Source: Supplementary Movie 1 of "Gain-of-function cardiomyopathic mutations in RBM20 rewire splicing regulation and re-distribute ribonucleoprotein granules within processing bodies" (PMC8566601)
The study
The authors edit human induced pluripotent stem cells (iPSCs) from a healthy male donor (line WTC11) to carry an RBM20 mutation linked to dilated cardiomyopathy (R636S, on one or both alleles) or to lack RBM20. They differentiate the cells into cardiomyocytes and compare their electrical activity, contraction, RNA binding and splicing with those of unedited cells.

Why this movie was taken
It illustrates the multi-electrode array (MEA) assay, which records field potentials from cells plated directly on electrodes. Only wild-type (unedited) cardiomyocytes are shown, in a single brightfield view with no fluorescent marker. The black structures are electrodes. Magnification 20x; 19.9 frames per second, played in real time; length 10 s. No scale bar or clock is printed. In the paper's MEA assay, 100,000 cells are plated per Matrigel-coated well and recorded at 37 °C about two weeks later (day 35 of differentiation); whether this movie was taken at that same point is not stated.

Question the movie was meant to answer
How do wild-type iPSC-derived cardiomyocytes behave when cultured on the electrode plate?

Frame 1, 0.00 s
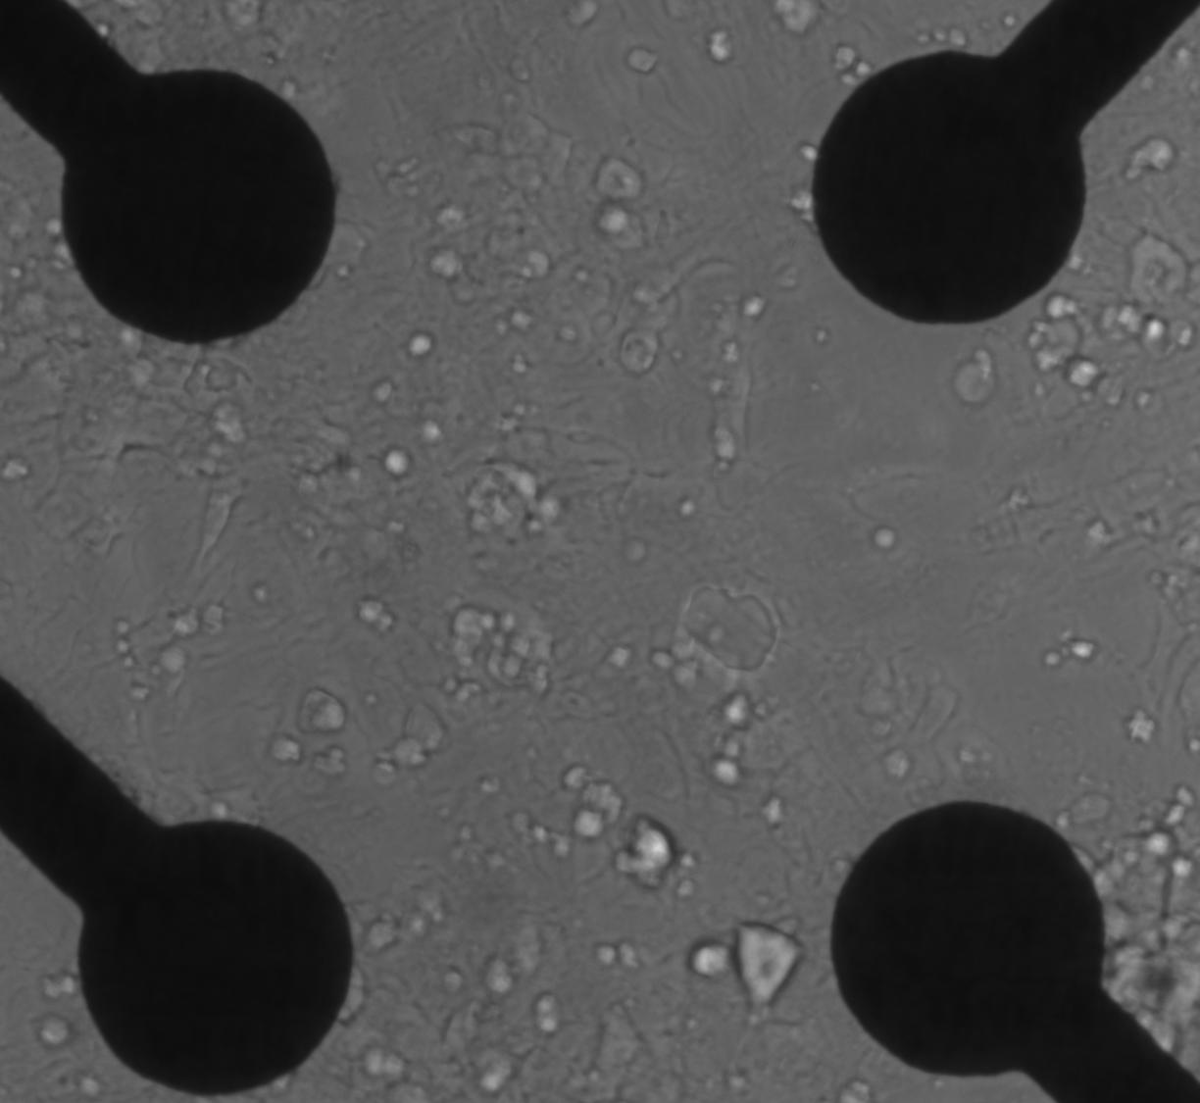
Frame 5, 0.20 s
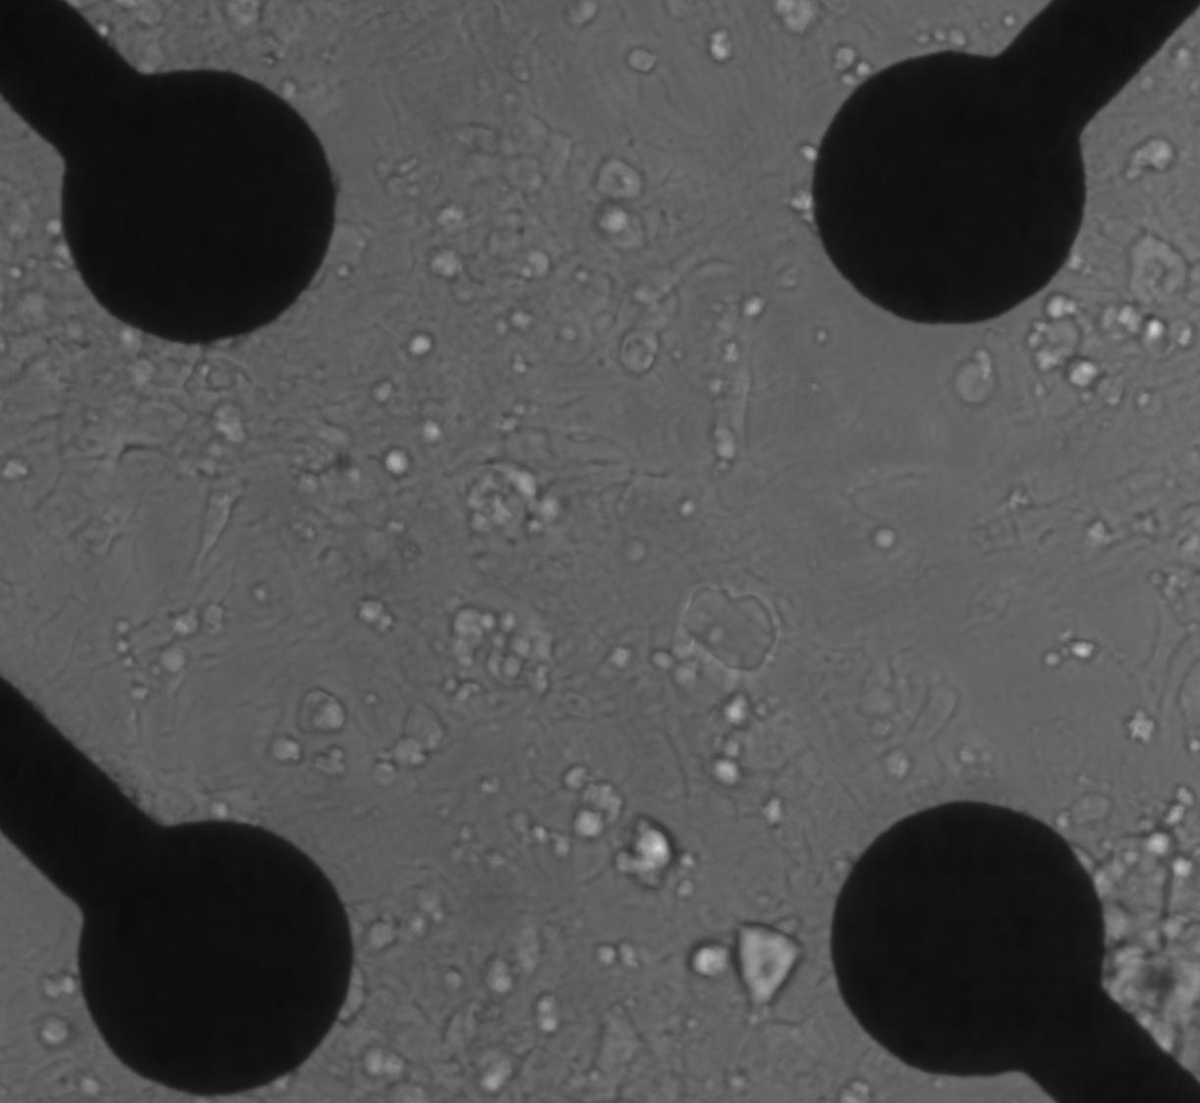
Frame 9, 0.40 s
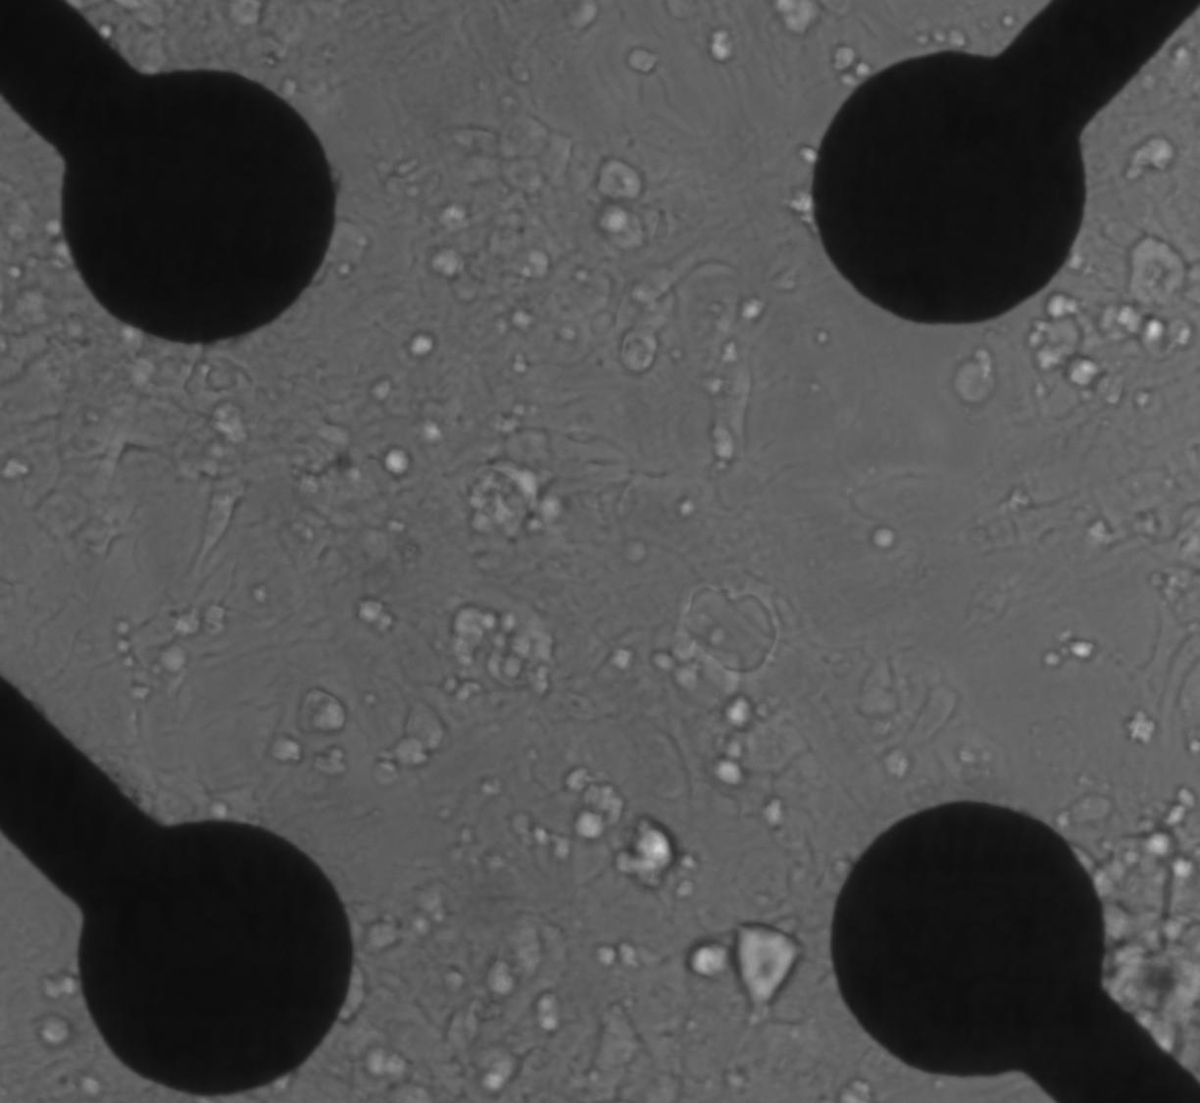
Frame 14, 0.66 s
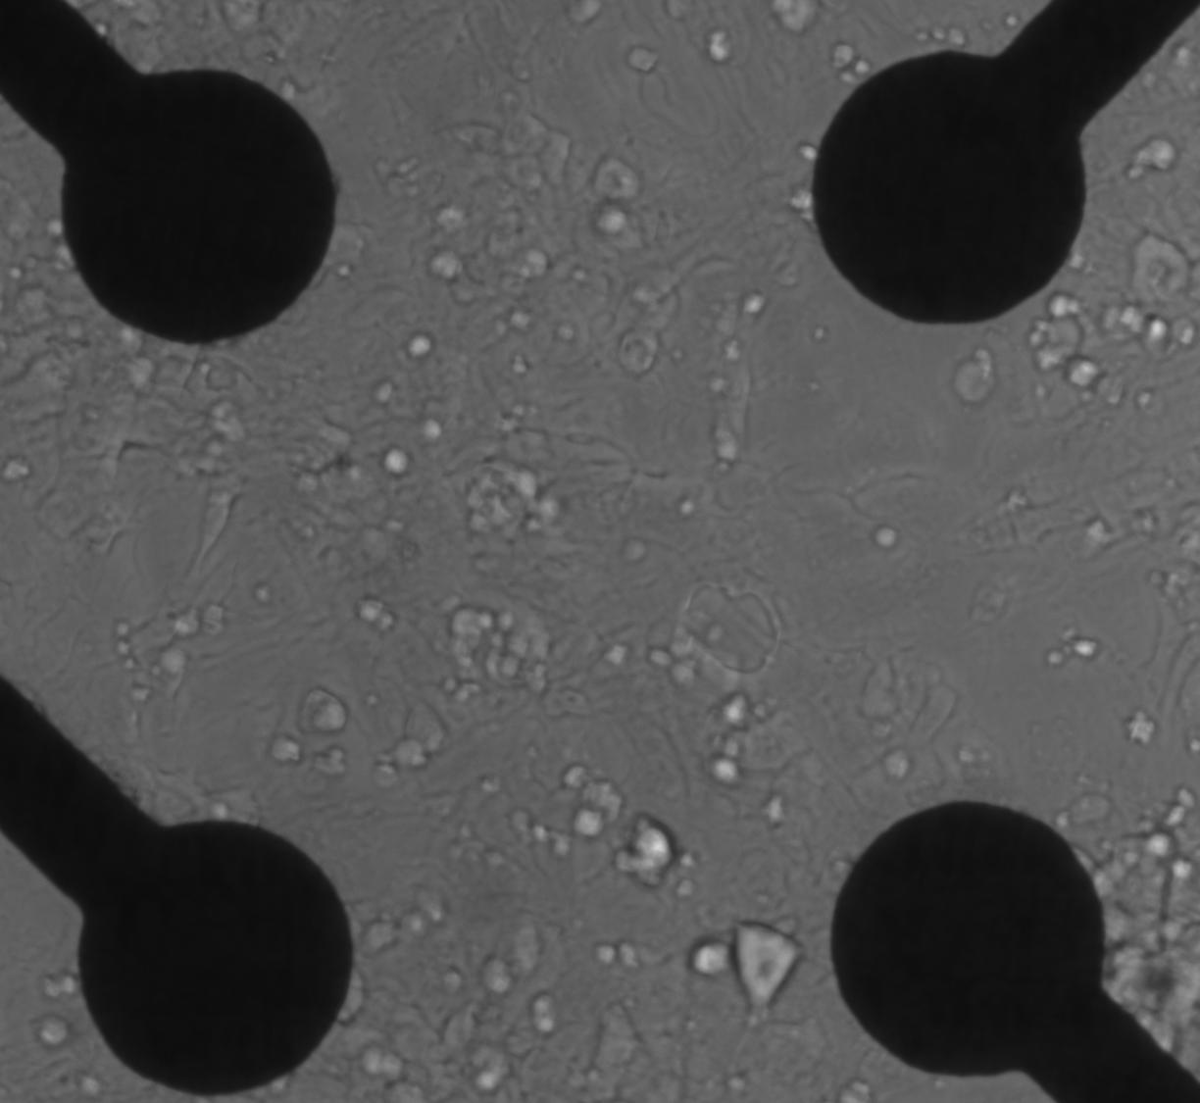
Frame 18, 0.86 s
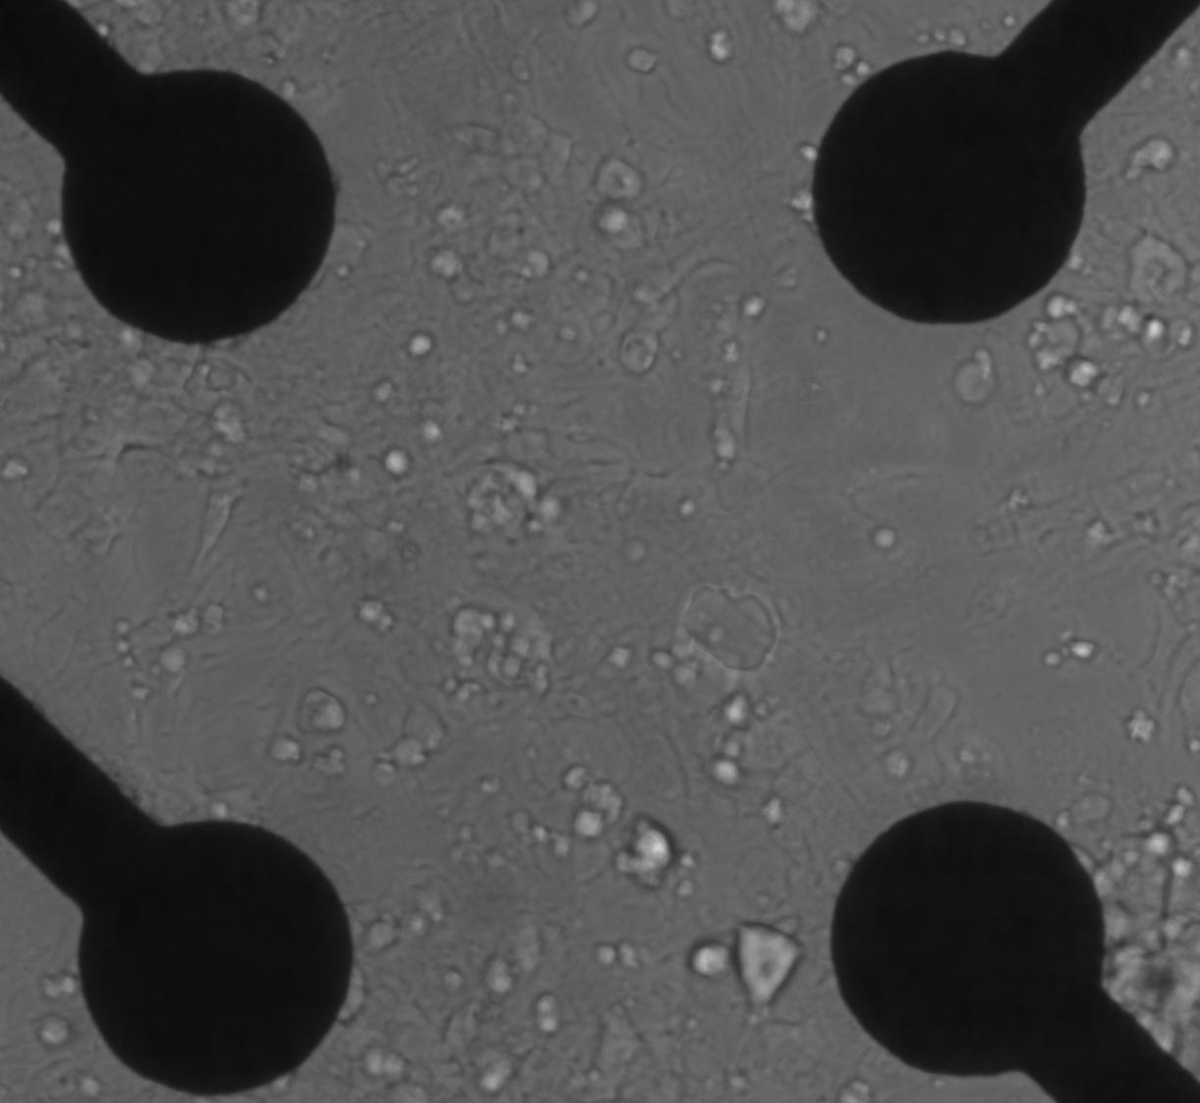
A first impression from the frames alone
The tissue reverses direction within each beat, suggesting an early weak contractile source overridden by a later, stronger one. Seen: in the first beat, these bodies move toward the electrode beside the triangular cell from about 0.30-0.40 s. They reverse near 0.45 s and travel further toward the granular cluster, peaking at 0.56-0.61 s. The later beats repeat this path, including the early step seen again at 8.84-8.89 s. Established: in a well-coupled sheet, excitation should cross so small a field in a few milliseconds, far less than the roughly 0.1 s before reversal. Inference: the delay probably lies after excitation. Cells may differ in calcium release, myosin isoform, myofibril content or load, or a thicker neighbouring cluster may pull first. Poorly coupled patches with locally slow conduction are the main alternative. A beat-by-beat reversal map would give a mechanical measure of cell heterogeneity that a field-potential spike would miss.

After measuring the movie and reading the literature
Neighbouring heart-cell patches shorten out of step
In one filmed sheet of beating human heart cells, small neighbouring patches reach full shortening up to about a quarter of a second apart, so about half of the trackable sheet is pulled one way and then back within each beat; why the patches differ was not tested.

Untested first: this is one wild-type field without voltage, calcium, staining or pacing, and the paper's other two movies show bulk tissues that cannot serve as controls. The movie shows how the sheet moves, not when each cell is excited or why cells differ.

The reversal is real. Bodies below the scalloped outline move about 2 px toward the lower-right electrode by 0.40 s, then swing 0.7-0.8 px past rest by 0.66 s; those to its left go about 1 px out and 3 px back. Opposite-direction crossings occur in 12 of 12 beats, while the electrodes hold still to about 0.2 px. It is not universal: 6 of 12 landmarks reverse in most beats and 6 do not. Across the field 3,068 of 5,847 tiles reverse, and a smaller window gives 3,046 of 5,839. A simulated sheet with one shared twitch gave 0 of 4,833. On a stricter angle test the share is 30%.

Strain shows local patches out of step. Early patches shorten about 2.8% by 100 ms and are then lengthened; others peak near 250 ms; a third set is stretched first and shortens near 340 ms. Fifteen early patches scattered over the field begin within 15 ms, and peak time has no field-wide gradient. With the paper's wild-type conduction velocity near 0.11 mm/ms, a slow wave across this view is very unlikely. The early pull is neither single nor weak, contrary to the reader's wording.

One count limits the interpretation. Of 33 later-peaking patches, 20 begin net shortening only after 80 ms. Sixteen of these are stretched first, which fits slow cells being pulled by fast ones but also fits cells that are activated late; four show no clear stretch. Near-synchronous excitation with cell-to-cell contractile or adhesion differences remains my preferred account (0.65), resting partly on published work in other sheets. Local late activation keeps 0.2. Some of the latest shortening is probably recoil.

The source paper uses the movie to show beating. I found no map of monolayer motion in its MEA text, Fig. 1, Supplementary Fig. 1 or peer review file.

The behaviour is known. Huethorst and colleagues (PMC9299844) reported multi-peaked local contractions, constant from beat to beat, in such sheets on rigid plastic or glass, with matching action potentials and synchronous onset, and modelled cells shortening and elongating one another. Izumi-Nakaseko and colleagues (PMC7511828) saw contraction order depart from excitation order on an electrode array. What is left here is direction, strain sign and finer scale in one field: a clear illustration rather than a new phenomenon.

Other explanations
1. One slow wave across the field. Against: 15 of 15 early patches in all quarters start within 15 ms, no peak-time gradient, and wild-type conduction plotted near 0.11 mm/ms (Fig. 1d) would cross ~0.56 mm in ~5 ms. That value comes from other recordings, not this movie. 0.03.
2. Locally late activation of poorly coupled patches. For: 20 of 33 middle and late patches start net shortening at >=80 ms. Against: 11 of 33 start by 35 ms yet peak late (some are small and may border early patches); delays over 100 ms across tens of µm would need near-block in 12 of 12 beats. Not excluded. 0.2.
3. The same twitch everywhere, with uneven adhesion, slip or viscous coupling. A linear quasi-static sheet cannot reverse (0 of 4,833), but a nonlinear one could; not simulated. 0.1 alone; may contribute.
4. Late shortening as elastic recoil. Probable for part of the late class: 12 of the 13 late patches starting after 130 ms are stretched first. Contributor, not a full account, because middle patches shorten while mean displacement is rising.
5. Stage, fluid, focus or compression. Electrodes static; control clean. Out-of-plane motion may bias single bright bodies. 0.02.

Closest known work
Nearest, opened: PMC9299844 (Huethorst et al. 2021). hiPSC-cardiomyocyte sheets on plastic or glass show multi-peaked local contractions beside simple twitches, constant beat to beat, with synchronous contraction start and matching action potentials; absent on hydrogel. Their stiff-support model gives shortening and elongation of cells. They credit differential adhesion and cell heterogeneity. Same: the phenomenon and mechanical reading. Left as new here: in-plane direction reversal, measured strain sign and timing at finer scale, in one WTC11 field on an MEA plate. They used direction-blind pixel change on 100 µm squares.
PMC7511828 (Izumi-Nakaseko et al. 2020; opened): motion vectors plus field potentials on an electrode array; order of contraction need not follow excitation, with variable calcium stores and passive stretch of the central region suggested. Differs: larger regions, pacing.
PMC5900384, PMC6475633 (abstracts only): cell-to-cell contractile imbalance in hypertrophic cardiomyopathy.

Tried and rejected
Boxes at electrode rims appeared to move because they held cells; electrode centroids are still. 3D-tissue tracking is not used as a control: poor rest frame, large displacements, bulk geometry. Conduction wave: plane fit R2=0.015. Single-time-course sheet: no reversals. Odd/even-beat agreement of peak times (r=0.993) shows repeatability only; the tiles are smoothed and not independent. Most single tiles (3,532 of 5,847) have one displacement-magnitude peak and 2,315 have two or more, so a count of peaks shows less complexity than direction does. The main dense map stopped at frame 157 (9 beats) on time limit; the smaller-window check used 100 frames.

